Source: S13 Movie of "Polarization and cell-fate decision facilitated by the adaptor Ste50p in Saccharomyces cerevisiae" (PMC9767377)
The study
The authors follow single budding yeast cells (Saccharomyces cerevisiae) exposed to mating pheromone, which can arrest the cell cycle and make cells grow a pointed mating projection (shmoo). They ask where the pheromone-pathway adaptor protein Ste50p is, and how much of it there is, over time.

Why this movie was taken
It is one of a set of time-lapse movies comparing Ste50p level with the shape response of individual cells. The cells express Ste50-GFP; the strain described is ste50Δ bar1Δ, carrying the tagged gene under its own promoter on a low-copy plasmid. They were treated with 2 µM α-factor. Left panel: GFP fluorescence, apparently in a false-colour scale from dark red to yellow and white (brighter = more Ste50-GFP). Right panel: DIC view of the same field, showing cell shape. The paper describes imaging every 10 min for 8-12 h, but the interval and span of this 29-frame file are not confirmed. No clock or scale bar is visible in the frames supplied.

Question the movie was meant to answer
How do the Ste50-GFP level and the shape of individual cells behave over time in pheromone?

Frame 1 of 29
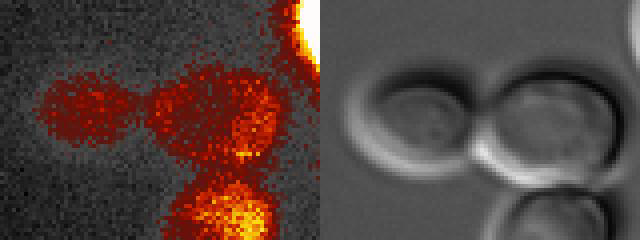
These are budding yeast of the a mating type. In this pathway, as known from other work, α-factor binds the receptor Ste2, and the freed Gβγ recruits Ste20 and the scaffold Ste5, which carries the kinases Ste11, Ste7 and Fus3. Through Far1, Gβγ also brings in Cdc24, producing active Cdc42 that switches Ste20 on (PMC8533825). Ste50 binds Ste11 and, through its RA domain, Cdc42, helping hold Ste11 at the membrane where Ste20 can reach it. Fus3 then acts through Far1 and Ste12 to arrest cells in G1, induce mating genes and direct growth into a shmoo. Without the Bar1 protease, cells cannot degrade α-factor that way, so the stimulus should persist. The experiment asks how Ste50 level and location track each cell's shape.

At the start, the cells are still rounded or oval, with no mating projection. A larger cell is joined at a narrow neck to a smaller one, probably mother and large bud or a just-divided daughter; whether they have separated is unclear. Both contain weak, diffuse Ste50-GFP. The mother's signal is stronger on the side away from the neck and dimmer centrally, perhaps where a vacuole excludes protein. The cell below holds more Ste50, and one at the edge far more, plausibly reflecting plasmid copy number, although saturation hides the brightest level.

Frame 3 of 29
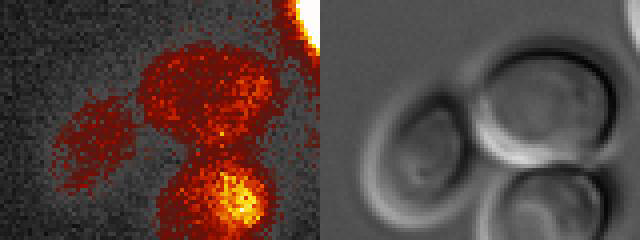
The mother and smaller cell are completing separation, which fits a cycle already under way when pheromone arrived. The pair keeps its end-to-end alignment through frame 2. By frame 3 the smaller cell has swung sharply around the former neck to lie obliquely beside the mother, and the mother's tapered neck side has rounded off. Such a sudden hinge-like move suggests that the septum linking them has largely given way, so they are most likely mother and newborn daughter. In budding yeast, daughter-expressed, Ace2-dependent enzymes such as the chitinase Cts1 digest this septum. Both cells would then be in G1, where Far1 can hold them, but neither shows a projection yet.

Ste50-GFP stays weak in both. A small brighter patch by the mother's neck in frame 2 is gone in frame 3, too brief to call recruitment. In the cell below, Ste50 concentrates beside a rounded, vacuole-like body, supporting exclusion from the vacuole.

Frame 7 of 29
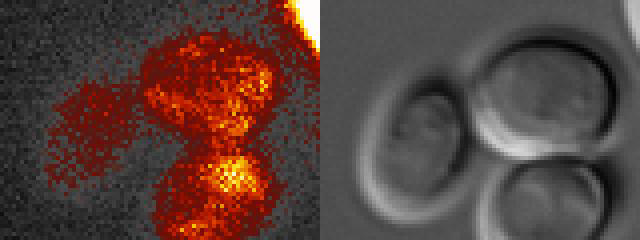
The mother is building up Ste50 while her presumed daughter is not. Her Ste50-GFP rises modestly but progressively over these frames, settling into uneven patches at the side away from the daughter, near the daughter and next to the cell below. Dimmer areas between them fit cytoplasm squeezed around vacuoles, so this is not clear recruitment to a growth site. Continued synthesis without dilution into a bud could explain the rise, though a focus shift could contribute. The daughter stays faint while enlarging slightly. One guess is uneven inheritance of the low-copy plasmid: in this ste50Δ background, a cell without it could make no new Ste50.

Neither cell has budded or formed a projection, which is compatible with G1 arrest but could still be ordinary G1. In the cell below, the main Ste50-rich region shifts toward the mother as its internal, vacuole-like contours rearrange, so cytoplasmic redistribution is likelier than polarisation.

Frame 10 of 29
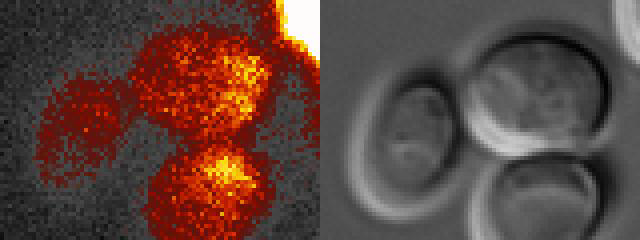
The mother keeps accumulating Ste50 while remaining unbudded. Her Ste50-GFP rises modestly, mostly in the half away from the daughter, where separate patches become a broader rich zone by frame 10. A compact spot facing the cell below stands out in frame 8 but has dispersed by frame 9, so it is not a lasting polarity site. The broad zone lies inside the cell rather than as a thin cap on the cortex, and the outline there stays smooth. Cytoplasm displaced by vacuoles, whose contours change on the opposite side, is therefore likelier than Cdc42-linked recruitment; a site still being chosen remains possible.

The daughter remains faint and unbudded, still fitting poor plasmid inheritance or low expression. In the cell below, the Ste50-rich patch spreads out by frame 9 and is concentrated toward the mother again by frame 10 as a curved, vacuole-like boundary appears, which supports the redistribution reading. Prolonged lack of budding is increasingly compatible with Far1-dependent G1 arrest, but no projection has formed.

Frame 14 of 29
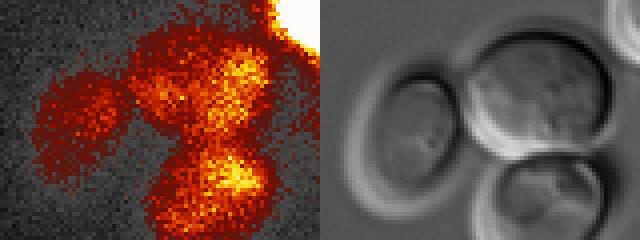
The mother goes on accumulating Ste50 while staying unbudded, as expected if pheromone signalling is blocking Start through Far1 while protein synthesis continues. If the interval is 10 min, she has now gone over two hours without budding, which strengthens the case for G1 arrest. Neither she nor her daughter has formed a projection. The mother's Ste50-rich half, away from the daughter, persists and is densest around frame 13, but it stays broad and internal. By frame 14 a second patch appears toward the daughter, so Ste50 has not settled at one polarity site.

The daughter's Ste50-GFP also rises slightly, mainly on her mother-facing side. That makes low expression likelier than the complete plasmid loss I suggested, although autofluorescence could contribute.

In the cell below, Ste50 spreads, forms a band beside a curved internal boundary in frame 13, then gathers mainly toward the mother in frame 14 as several vacuole-like bodies appear. Such quick shifts without outward growth again favour cytoplasm being displaced by remodelling vacuoles.

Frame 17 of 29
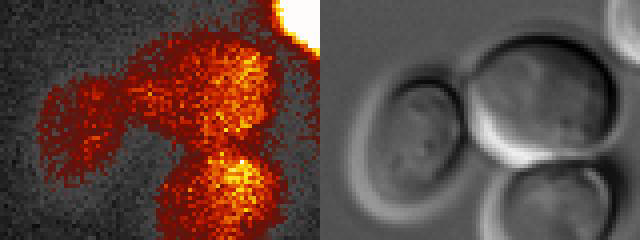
The mother's Ste50 reaches a plateau, and she has neither budded nor formed a shmoo. Her Ste50-GFP is strongest in frames 15 and 16, then weaker and more even in frame 17. Her daughter and the cell below dim at the same moment, so a focus change is likelier than degradation. The patch toward the daughter loses its distinctness, while the rich half away from her persists, still broad and internal. This looks like a stable cytoplasmic arrangement rather than a polarity cap. Lasting G1 arrest remains the best explanation; arrest without a projection could mean that Cdc42 has not yet settled at one site.

The daughter stays faint and unbudded. Her Ste50 remains biased toward the mother but breaks into patches strung along that half of the cell, as expected of cytoplasm beside a vacuole and not of a single polarity site.

In the cell below, Ste50 is most concentrated in frames 15 and 16 beside distinct vacuole-like bodies. By frame 17 those contours have largely gone and Ste50 is less tightly gathered, consistent with vacuole remodelling, although the cell has also shifted slightly and may lie at a different focus.

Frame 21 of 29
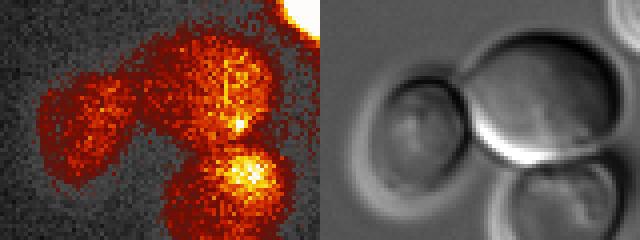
The mother may be starting to gather Ste50 at a polarity site, but the evidence so far is a single frame. Her overall level has not risen, and her rich half stays broad and internal through frame 20, then a compact Ste50-GFP spot appears in frame 21 near the margin facing the cell below. Cdc42-linked recruitment at an emerging shmoo site would produce such a patch. However, a similar spot dispersed after frame 8, her outline there has not bulged, and a small body near that margin could instead be involved. Her daughter-facing side grows dim relative to her middle as a smooth, vacuole-like boundary appears in frames 19 and 20, again favouring exclusion there.

The cell below concentrates Ste50 abruptly by frame 18 and keeps a dense mother-facing patch through frame 21. This outlasts its earlier shifts, so polarisation becomes more plausible, but the patch is broad and lies near curved, vacuole-like contours, with no visible projection.

The daughter is now accumulating Ste50 herself while the mother's level stays flat. Her Ste50-GFP climbs to its highest so far in frame 21, in a band along her mother-facing half, although she is still dimmer than the mother. A cell without the plasmid should not do this, so low or delayed expression is the better guess. Both remain unbudded, consistent with continued G1 arrest.

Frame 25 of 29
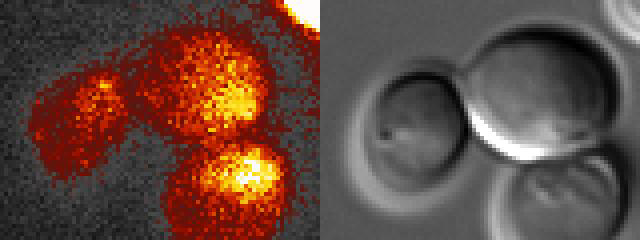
The mother resumes accumulating Ste50, most densely in the cytoplasm near the cell below, so the spot that I had from a single frame was not a flicker like the one in frame 8. The Ste50-GFP patch persists through all these frames and brightens with the cell as a whole, but it broadens from a compact spot by frame 23 and lies further inside the cell by frame 25. A maturing polarity site would be expected to tighten against the cortex and push it outward, yet her outline stays smooth. Cytoplasm crowded beside a large vacuole therefore remains likelier, though a weak, wandering Cdc42 site is possible.

The daughter's Ste50 rises further in frame 23, and the band along her mother-facing half draws in toward the contact with the mother while the opposite side stays dim. Her internal contours rearrange at the same time, which again suggests exclusion by a vacuole. The cell below holds its dense patch, which moves slightly away from the mother in frames 23 and 24 and back by frame 25, without visible outgrowth.

Mother and daughter remain unbudded and shmoo-free, so arrest still appears uncoupled from projection growth.

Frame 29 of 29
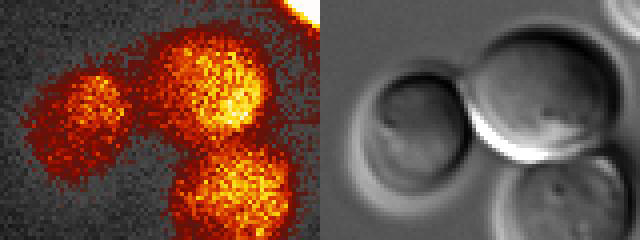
The cell below disperses its concentrated Ste50, which weakens my frame 21 suggestion that its patch was becoming a polarity site. The patch moves toward the cell's outer side through frame 28, then spreads almost evenly by frame 29 as the curved, vacuole-like contours give way to smoother cytoplasm. The rest of the cell brightens as the patch fades, so Ste50 is redistributed rather than lost. Cytoplasm released by vacuole remodelling explains this better than Cdc42-linked recruitment, although a focus change could add to it.

The mother's Ste50 spreads through a larger part of her rich half in frames 27 and 28, then is again strongest near the cell below, without forming a cortical cap. She and her daughter end with about the most Ste50 of the movie; the daughter, still enriched on her mother-facing side, now matches the level her mother had around frame 7.

Mother and daughter end rounded, unbudded and shmoo-free, about 4.7 hours in if the interval is 10 min. The mother's outline has grown by about one sixth since the start, mostly across her short axis. In other work, G1-arrested cells that do not shmoo also grow evenly into large spheres (PMC4831791). Her modest rise in Ste50 was not enough to drive a projection. Far1-dependent arrest remains the likeliest reason for no budding, although nothing here reports pathway activity directly.

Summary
In pheromone signalling, as known from other work, Ste50 holds Ste11 near Cdc42 and Ste20 at the membrane; downstream Fus3 promotes G1 arrest and shmoo growth. Here, a presumed mother and daughter complete separation by frame 3 (about 20 min, if the interval is 10 min). Neither then buds or forms a projection through frame 29 (about 4.7 h), although both become rounder and somewhat larger. The mother's Ste50-GFP rises from frame 4 (about 30 min) to a plateau around frames 13-16 (about 2-2.5 h), stays flat or slightly lower until frame 22, then rises again from frame 23 (about 3.7 h) to the end, strongest near the cell below. The daughter stays fainter and starts later: she is flat until about frame 7, then climbs slowly on her mother-facing side and ends near the level her mother had at frame 7. The cell below repeatedly concentrates Ste50, then spreads it by frame 29. Cytoplasm displaced by remodelling vacuoles probably explains most of these patterns. Far1-dependent arrest is the likeliest cause of the missing buds, but is not measured.

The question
The movie answers this partly. Mother and daughter raise Ste50 modestly and at different times, yet both stay unbudded and shmoo-free (compare frames 1, 7, 14, 21 and 29). In these two cells a modest rise was therefore not enough for projection growth, and its broad internal patches never became a stable cortical cap. In companion movies of shmoo-forming cells (S10 and S12), Ste50 fills most of the cell to display saturation, which the mother and daughter never reach here. That fits low Ste50 going with no shmoo, although display scales may differ between files. Pheromone is unlikely to be limiting: other bar1Δ cells mostly shmoo at 2 nM (PMC4831791), and this dose is a thousand times higher. The movie itself cannot say what Ste50 level accompanies a shmoo, because no visible cell forms one. The cell below is cropped and the much brighter edge cell is saturated and mostly out of view. With no untreated cells or pathway reporter, pheromone's part in the rise is also unproven.

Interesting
1. The mother's Ste50-rich zone lies beside a smooth domain that grows prominent in DIC by frames 21-29. One enlarging vacuole may be crowding cytoplasm to one side. Confidence is moderate. Test: label vacuole membranes with FM4-64 and image z-stacks with a free cytosolic red protein; matching patterns would argue against specific Ste50 recruitment.

2. The mother and daughter enlarge and round up without a projection (frames 1-29); the mother's outline grows by about one sixth, nearly all across her short axis. In other work, G1-arrested cells that do not shmoo grow evenly into large spheres (PMC4831791). Here too little Ste50 may allow arrest but not stable polarity. Confidence is moderate for the shape change, low for the cause. Test: follow Whi5, a Cdc42-GTP or Bem1 marker, and a FUS1 reporter while varying STE50 dose at fixed α-factor, with volume measurements.

3. Presumed mother and daughter differ in Ste50 throughout, and the edge cell is far brighter. The daughter's late rise argues against her having lost the plasmid, but copy number may still set these differences, rather than pheromone. Confidence is moderate to low. Test: put a constitutive red reporter on the plasmid, or integrate STE50-GFP at its own locus, and see whether the spread shrinks.

